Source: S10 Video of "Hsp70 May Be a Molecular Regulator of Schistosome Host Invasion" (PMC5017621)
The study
The authors add chemicals to free-swimming cercariae of the parasitic worm Schistosoma mansoni (the skin-infecting larvae, with a head and a tail, shed from snails) and film their behaviour, to ask whether heat shock proteins play a part in host seeking and invasion.

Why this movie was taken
It compares praziquantel, the standard anti-schistosome drug, with PES, an Hsp70 inhibitor. Four labelled panels: filtered water (top left), 0.1% ethanol (top right; presumably the solvent control), 300 nM praziquantel (bottom left), 250 µM PES (bottom right). Plain transmitted light, no fluorescent marker. The focus is on the bottom of culture-plate wells, so larvae higher in the water are out of focus or unseen. 10× view; no scale bar stated. Not a continuous time lapse: title cards introduce separate real-time clips (captured at 60 fps) at about 10 min, 4 h and 24 h after treatment, with the time printed in the frame.

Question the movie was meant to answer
How do the position, movement and form of the larvae compare between the treatments at each time?

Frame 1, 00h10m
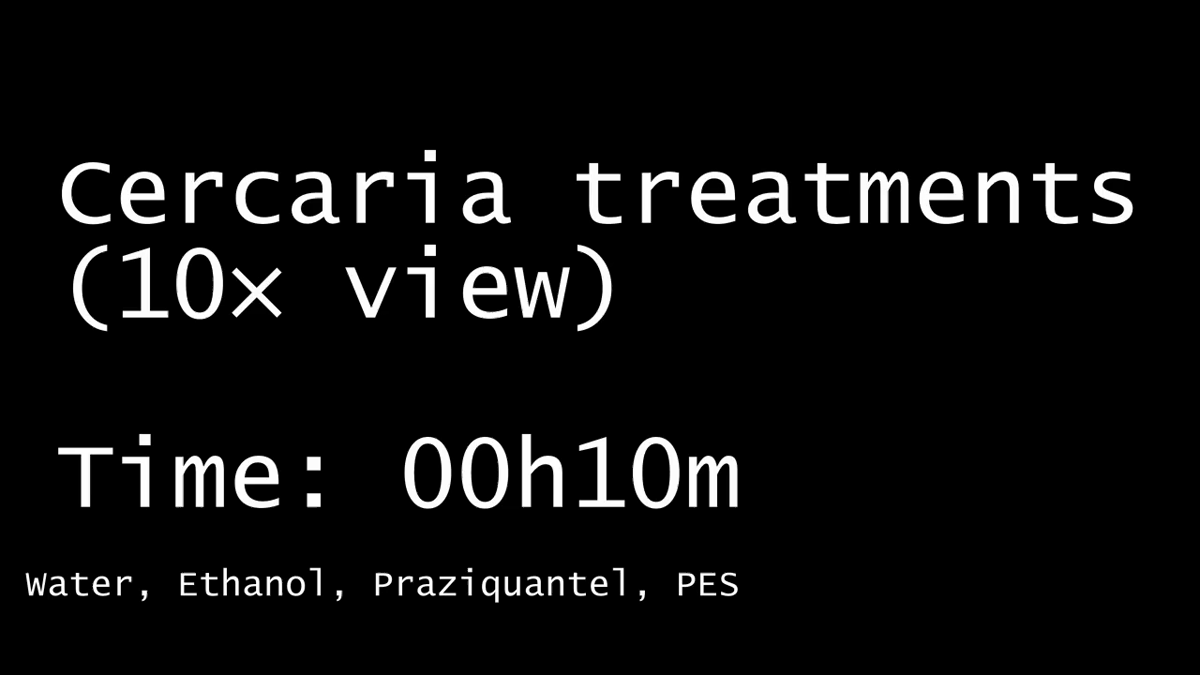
The system is the Schistosoma mansoni cercaria, a larva with one task: find skin and enter it before its fuel runs out. Its head carries suckers and the glands whose secretions help it penetrate skin. Its forked tail is a disposable motor, in which striated muscle burns stored glycogen to drive rapid beating. Cercariae do not feed, and in other work they survive for roughly a day or two, swimming up in bursts and sinking passively between them. A healthy larva therefore spends much of its time in the water column, while one whose muscle or nervous control fails should settle on the bottom, the plane in focus here.

The two drugs probe different parts of this machine. Praziquantel is known to cause calcium influx and muscle contraction in schistosomes, probably through a TRPM channel. PES inhibits Hsp70, a chaperone that keeps proteins folded, and may also disturb host-seeking signals; at 250 µM, general toxicity is possible too. Water and ethanol should show normal behaviour and any solvent effect, and by 24 h natural exhaustion as well.

The larvae are now about 10 min into treatment, but this title card shows none of them, so their state cannot yet be judged.

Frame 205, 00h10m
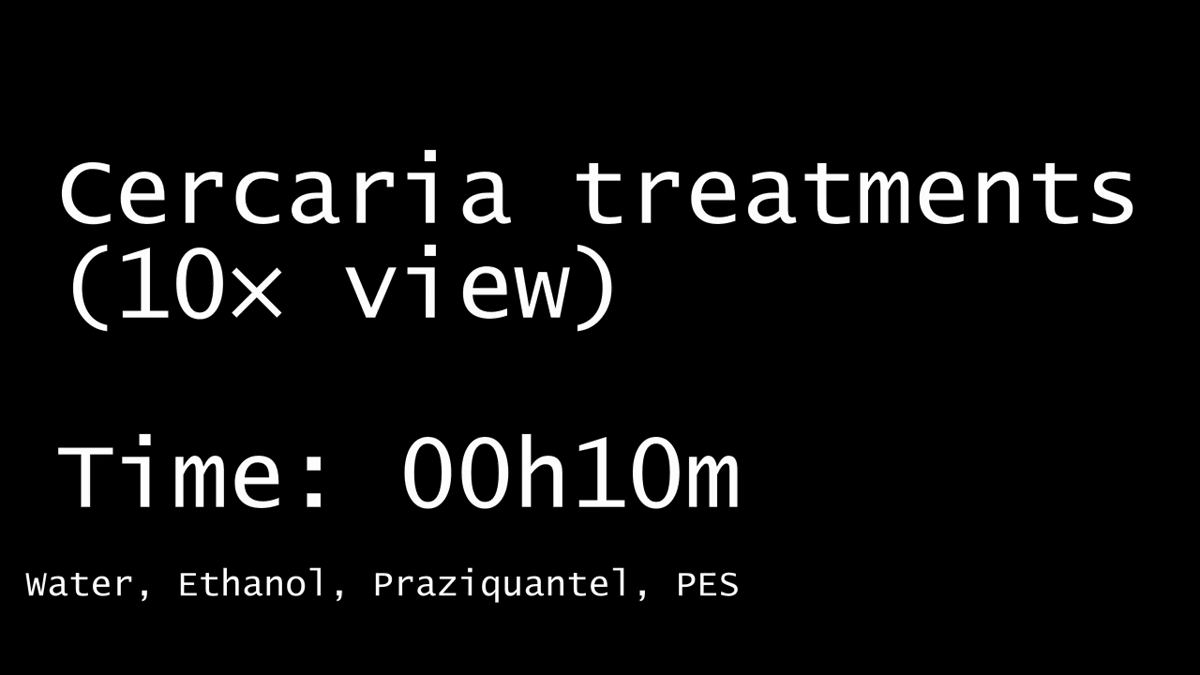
The larvae are still out of view: the 10-minute title card is unchanged, so this interval says nothing about how any treatment has affected the cercariae, and no earlier statement needs correcting.

The early time point is still useful for reading the clip that follows. Ten minutes is long enough for a drug acting directly on ion channels and muscle, as praziquantel is thought to do, to change posture or beating. Harm from failed protein folding would more likely build up over hours, so if PES larvae already behave differently at 10 min, that would point to a faster action, perhaps on signalling, membranes or energy supply. Glycogen exhaustion should hardly matter yet if the larvae were freshly shed, so water and ethanol larvae should give the cleanest baseline here.

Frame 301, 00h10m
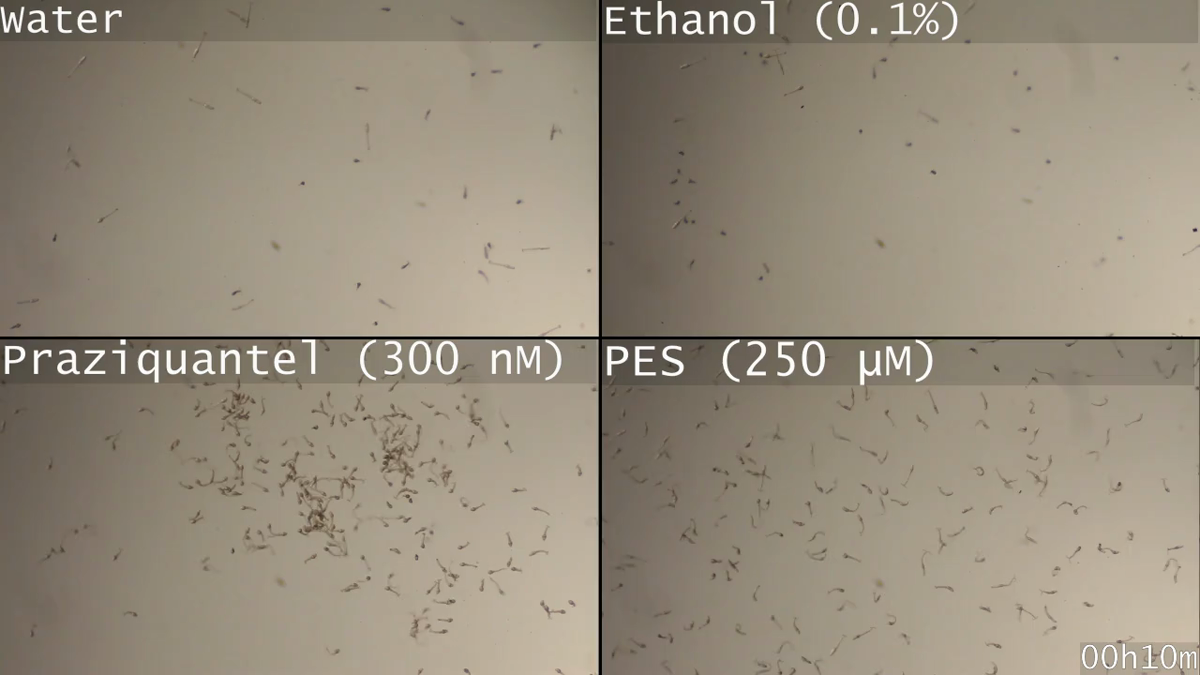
Within ten minutes both drugs already separate the larvae from the controls. In water and ethanol few cercariae lie in the focal plane. Many are blurred, or appear as dots that are probably larvae seen end-on, as expected if most are suspended or swimming higher up. The two controls look broadly alike, so 0.1% ethanol alone does not send larvae to the bottom.

Praziquantel and PES larvae crowd the bottom in focus, probably because their swimming no longer offsets sinking, although equal loading of the wells is assumed. Many praziquantel larvae have short, knob-like heads, which fits calcium-driven contraction of body-wall muscle, and they gather in clumps, perhaps through entangling or water flow. PES larvae are more evenly scattered, many with bent bodies or tails, suggesting a different muscular or nervous disturbance. Such an early PES effect favours something faster than gradual protein misfolding, including general toxicity. One still cannot show whether these larvae are paralysed or twitching.

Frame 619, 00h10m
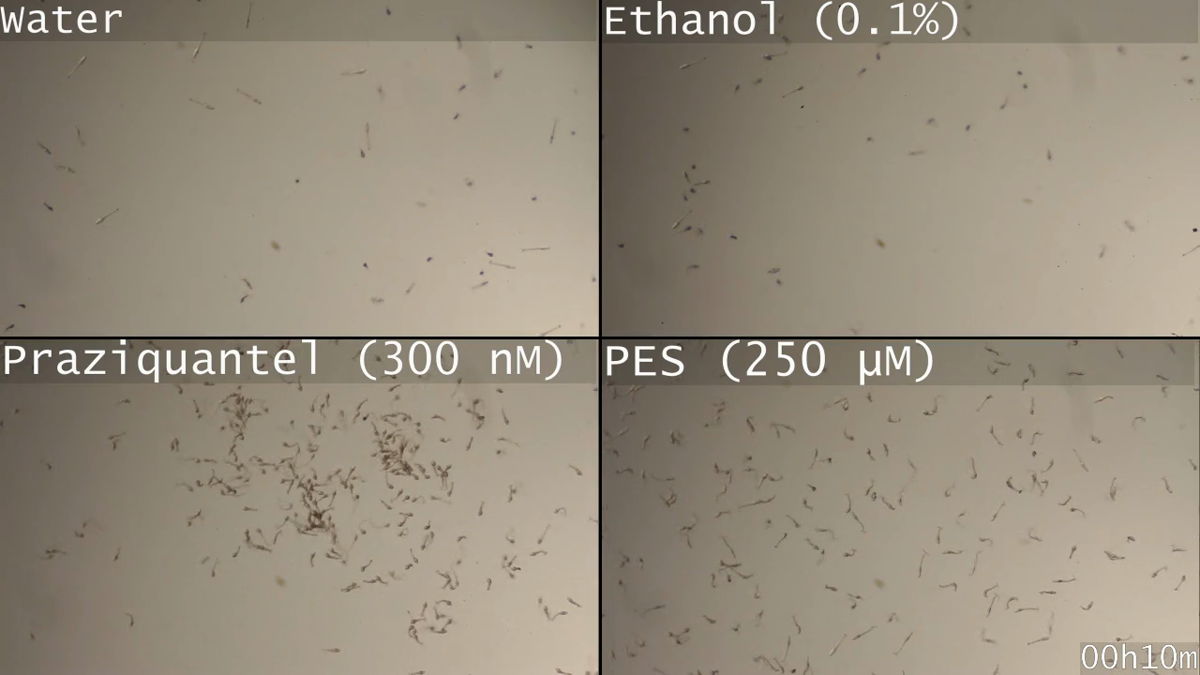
Neither drug has paralysed the larvae by ten minutes: over these few seconds, cercariae in both treatments keep bending and reorienting, yet most stay on the bottom. The praziquantel clumps hold their places while heads and tails shift within and around them, so muscle is still contracting but produces little net travel. This fits calcium entry driving excessive or poorly coordinated contraction better than flaccid failure, and it means the knob-like heads are not proof of a locked contraction. PES larvae alternate between curved and straighter shapes, still well spread, so their muscles also work; probably the coordination or power needed for upward swimming is what fails.

Control larvae mix rest and movement. Several straight larvae in water barely shift, while others turn, leave or drift in and out of focus, in line with intermittent swimming. Stillness alone is therefore not a sign of harm; the stronger contrast is drug-treated larvae that move without leaving the bottom.

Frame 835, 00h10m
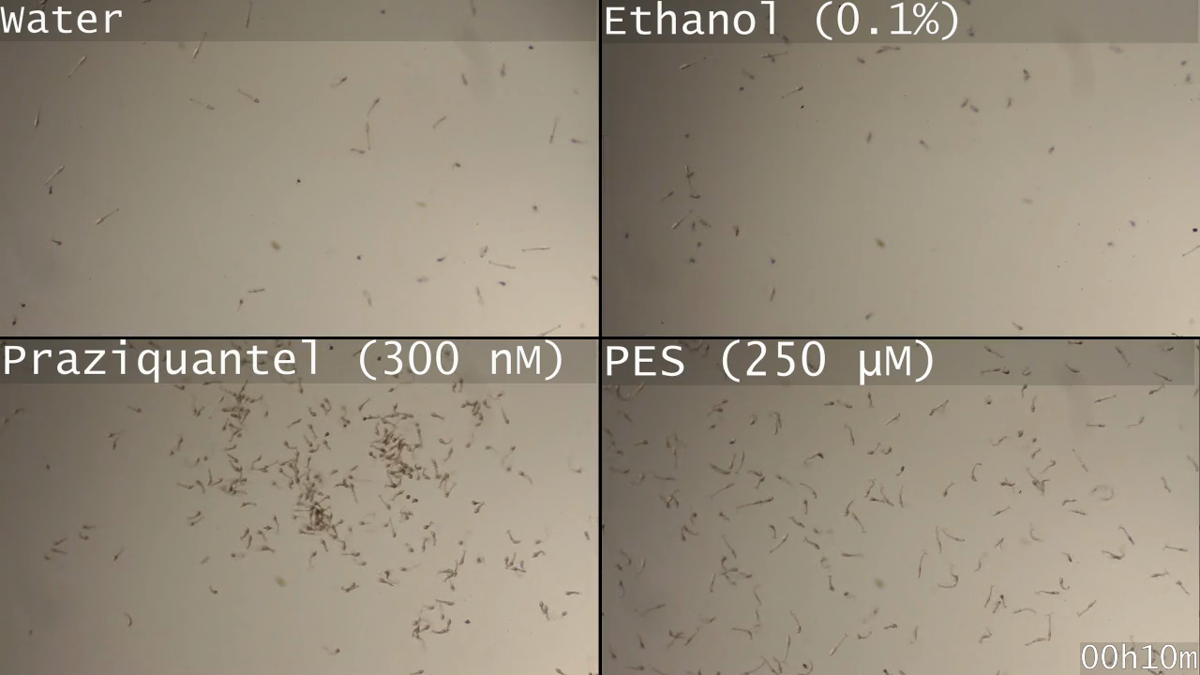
The drug-treated larvae stay trapped in active but unproductive movement, so the ten-minute pattern holds over these few more seconds. In praziquantel, the same clumps persist while heads and tails change angle within and around them. Looser neighbours also reorient, with little net travel. Their muscles still cycle, but probably without the coordinated tail beat that lifts a cercaria. PES larvae switch between bent and straighter postures, and one now traces a blurred loop, suggesting tight coiling or circling. That would fit unbalanced bending, though a single larva is weak evidence.

Control larvae again differ from one another: in ethanol a small group loosens as its members shift, and in water some larvae enter or leave focus while several straight ones hold position. Those still larvae may be resting or held by their suckers, which these frames cannot distinguish. No drift of controls toward the bottom is evident, so the solvent still looks harmless at this stage.

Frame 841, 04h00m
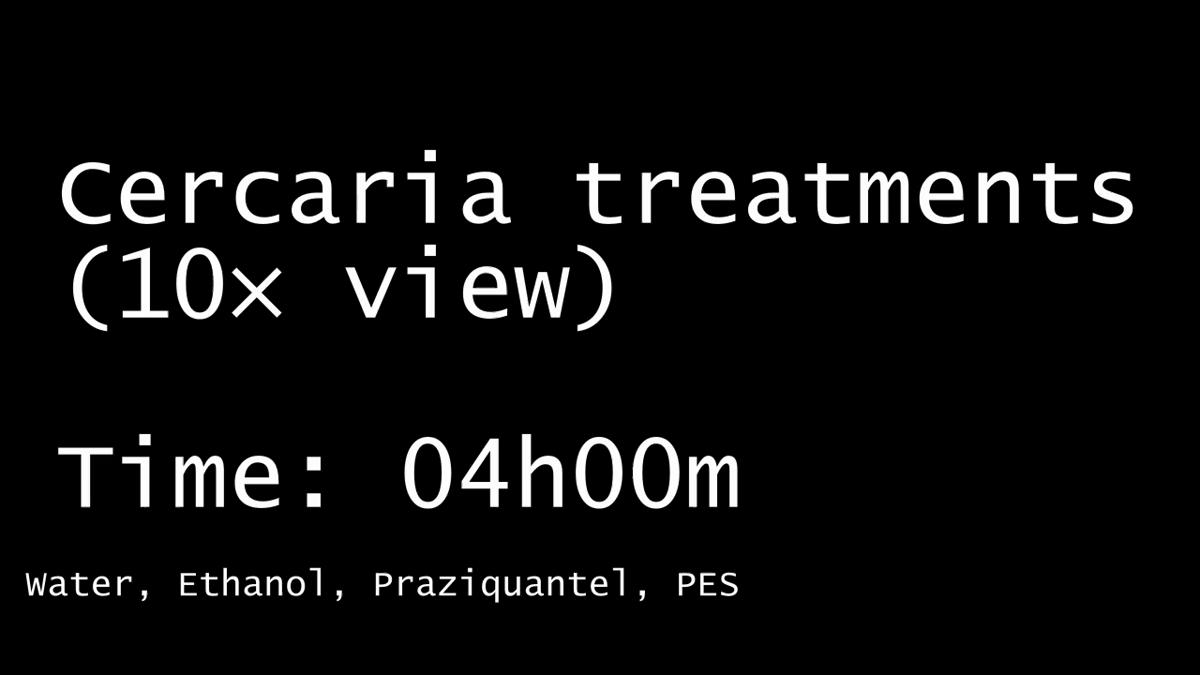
The larvae have now spent almost four more hours in treatment, but this title card shows none of them, so whether the drugged cercariae recovered, stayed trapped on the bottom or stopped moving is unknown.

The gap changes what the next clip can test. Four hours is long enough for damaged proteins to build up if PES blocks Hsp70, so PES larvae that had lost the bending seen at ten minutes would fit a slower injury added to the early one, though general toxicity or exhausted energy could look the same. Praziquantel larvae that still writhe would suggest lasting calcium disturbance without muscle death, while a return to swimming would suggest that they compensate. Control larvae have used some glycogen but should still swim, so any settling in water or ethanol must be discounted before blaming a drug.

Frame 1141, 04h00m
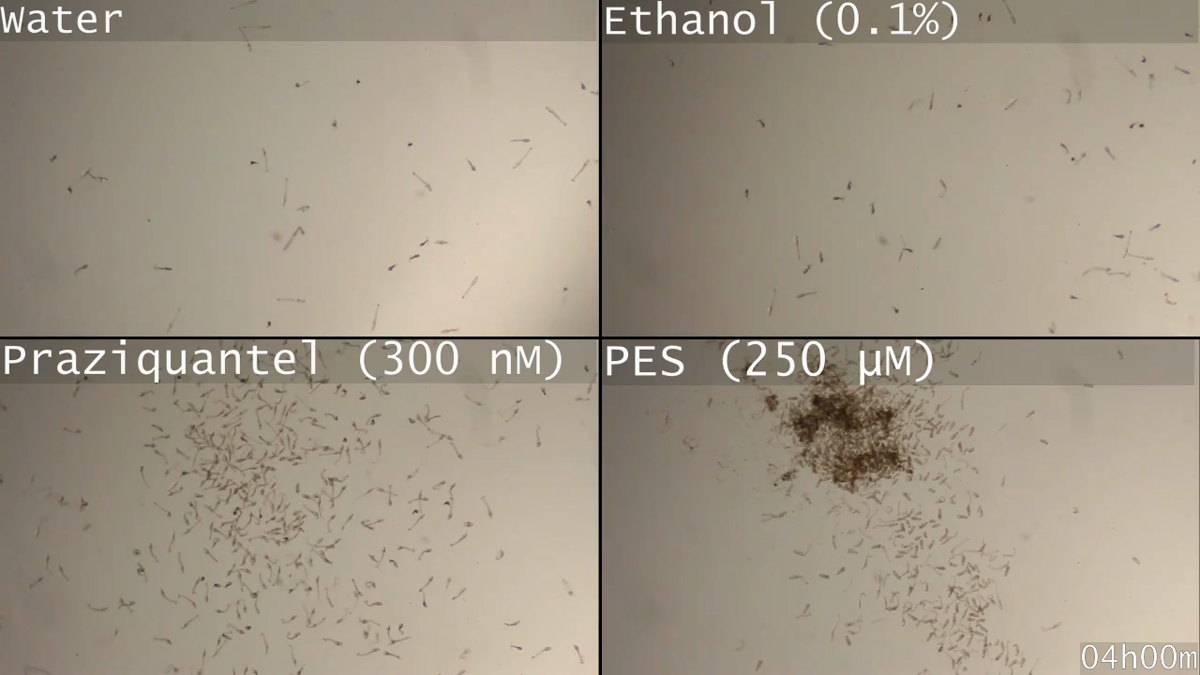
After four hours neither drugged group has recovered: cercariae in praziquantel and PES still crowd the bottom. Water and ethanol larvae remain sparse and mostly slender, with a few dark or end-on forms, so neither ethanol nor fuel loss explains the settling. Ethanol is probably not the PES solvent; in a companion movie of this study DMSO, used there as the PES control, also left few larvae on the bottom at 4 h.

The two drugs now diverge in form. Praziquantel larvae make a loose, broad gathering, and most keep a distinct head joined to an extended tail, so sustained calcium disturbance has probably impaired swimming without breaking up the body. Many PES larvae have lost their tails: beside a dense, matted aggregate lie short rods the size of a cercarial body, with thin, curved tails lying free between them, though some larvae remain whole. A 40× companion movie of PES at 1 h shows such aggregates as knotted tails with bodies round the rim, so tangling probably holds this one together.

Tail loss normally accompanies skin entry. Here it could be toxic damage or a shedding response set off without a host, and the form alone cannot decide. One frame cannot show whether any of these larvae still move, and the fields may differ between clips.

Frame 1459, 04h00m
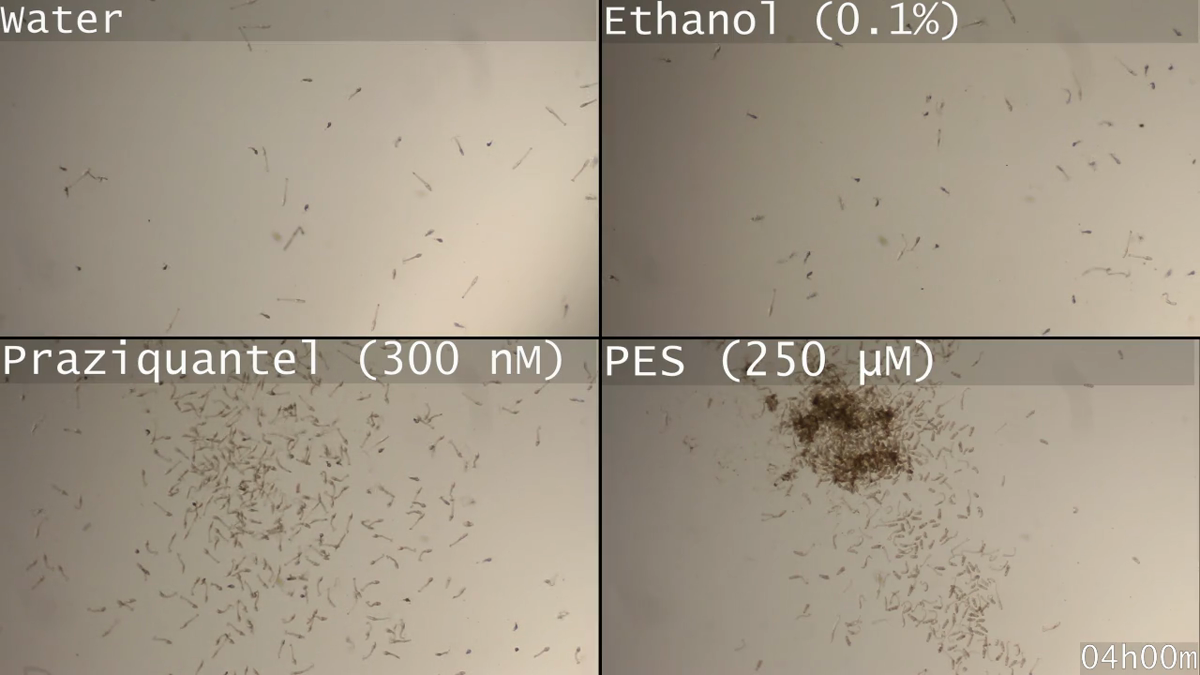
The two drugs now part ways in movement: praziquantel larvae are still contracting, while PES larvae have almost stopped. In praziquantel, cercariae within and around the gathering keep bending, straightening and turning on the bottom, yet the group as a whole stays put. After four hours, nerve and muscle still drive movement but not effective swimming, which fits a lasting calcium disturbance without muscle death.

The PES aggregate keeps its outline, and most loose larvae beside it hold the same positions and angles. Since these larvae bent actively at ten minutes, they have lost movement since then. Paralysis or death is probable; failed protein maintenance, general toxicity and energy collapse all remain possible. The aggregate is therefore probably passive now, whatever formed it.

In water and ethanol, many larvae shift or turn while some pale, straight ones stay still, so the controls include inactive individuals but remain motile as a group.

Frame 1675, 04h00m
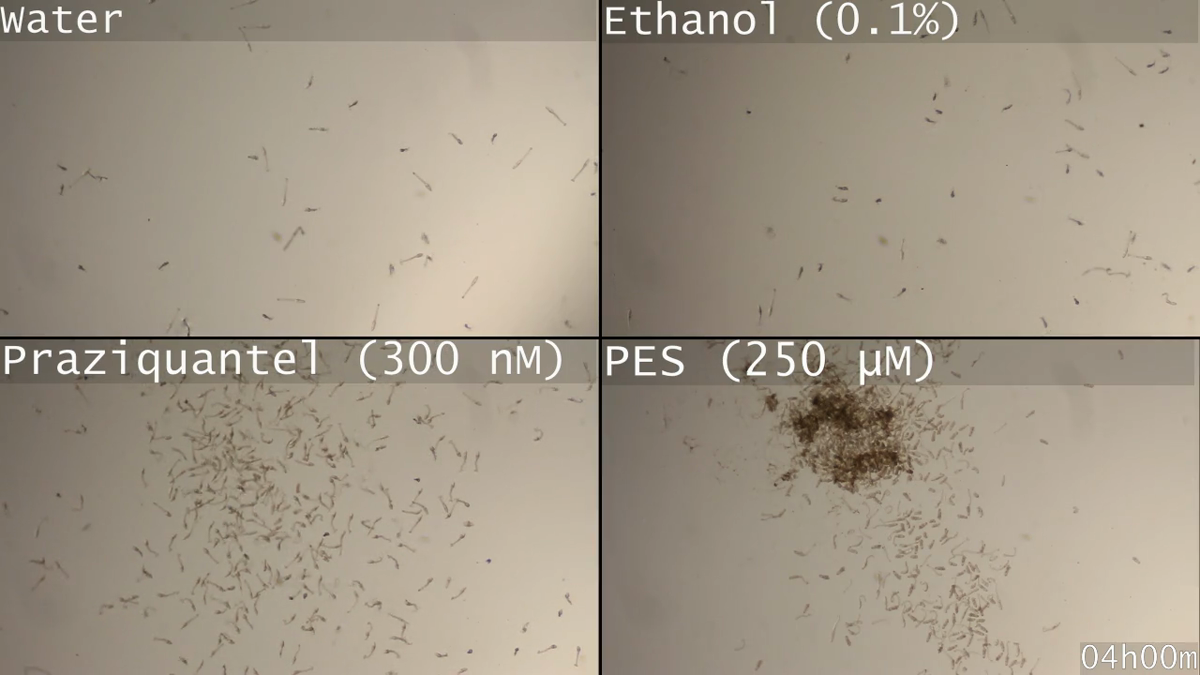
The praziquantel larvae still have working muscle but get little travel from it. Cercariae in the gathering keep bending and turning, and its densest spots come and go as neighbours change angle, yet its centre and spread stay the same. The movement is therefore local wriggling that largely cancels out across the group, and steady water flow is not carrying the crowd away. A few larvae do change place, but none of this amounts to the sustained beating that lifts a cercaria off the bottom.

PES larvae give no sign of recovery: the aggregate and nearly all its loose neighbours, tailless bodies and free tails included, keep their positions and angles. Longer stillness strengthens the case for paralysis or death over a brief pause, though seconds of filming cannot tell the two apart.

In water and ethanol, darker, compact larvae change place or orientation and some enter or leave view, while the same pale, straight larvae stay fixed. Those few may be resting, attached or already spent, but most control larvae retain effective locomotion.

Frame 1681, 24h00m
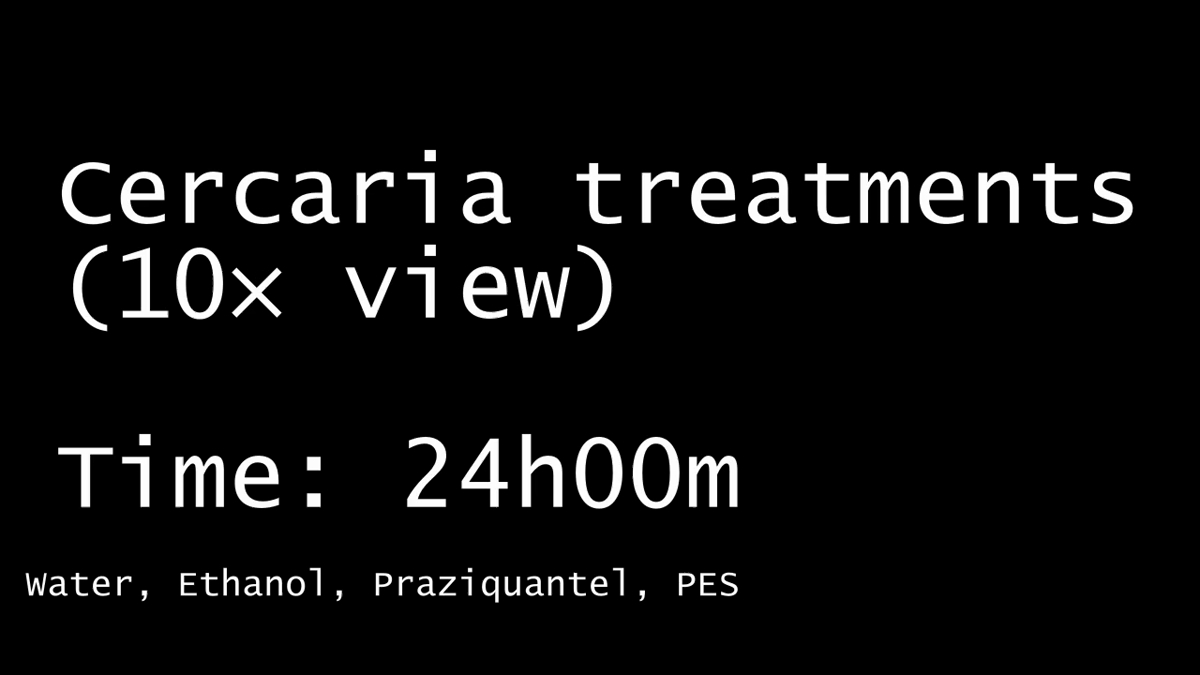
The larvae have now gone another twenty hours without food, but this title card shows none of them, so whether any still move at 24 h is unknown.

By this age the controls become part of the test. In other work cercariae live roughly a day or two, and infectivity falls sooner as glycogen runs down, so water and ethanol larvae may now settle, slow or die without any drug. Only a difference beyond theirs can be blamed on treatment. Praziquantel larvae were still writhing at 4 h; if that costs energy without lifting them, they might exhaust themselves earlier than controls, whereas continued bending would show that muscle and fuel survive a long calcium disturbance. PES larvae were almost motionless. Renewed movement would mean reversible paralysis, while continued stillness with breaking or decaying bodies would favour death, though it would not separate Hsp70 failure from general toxicity.

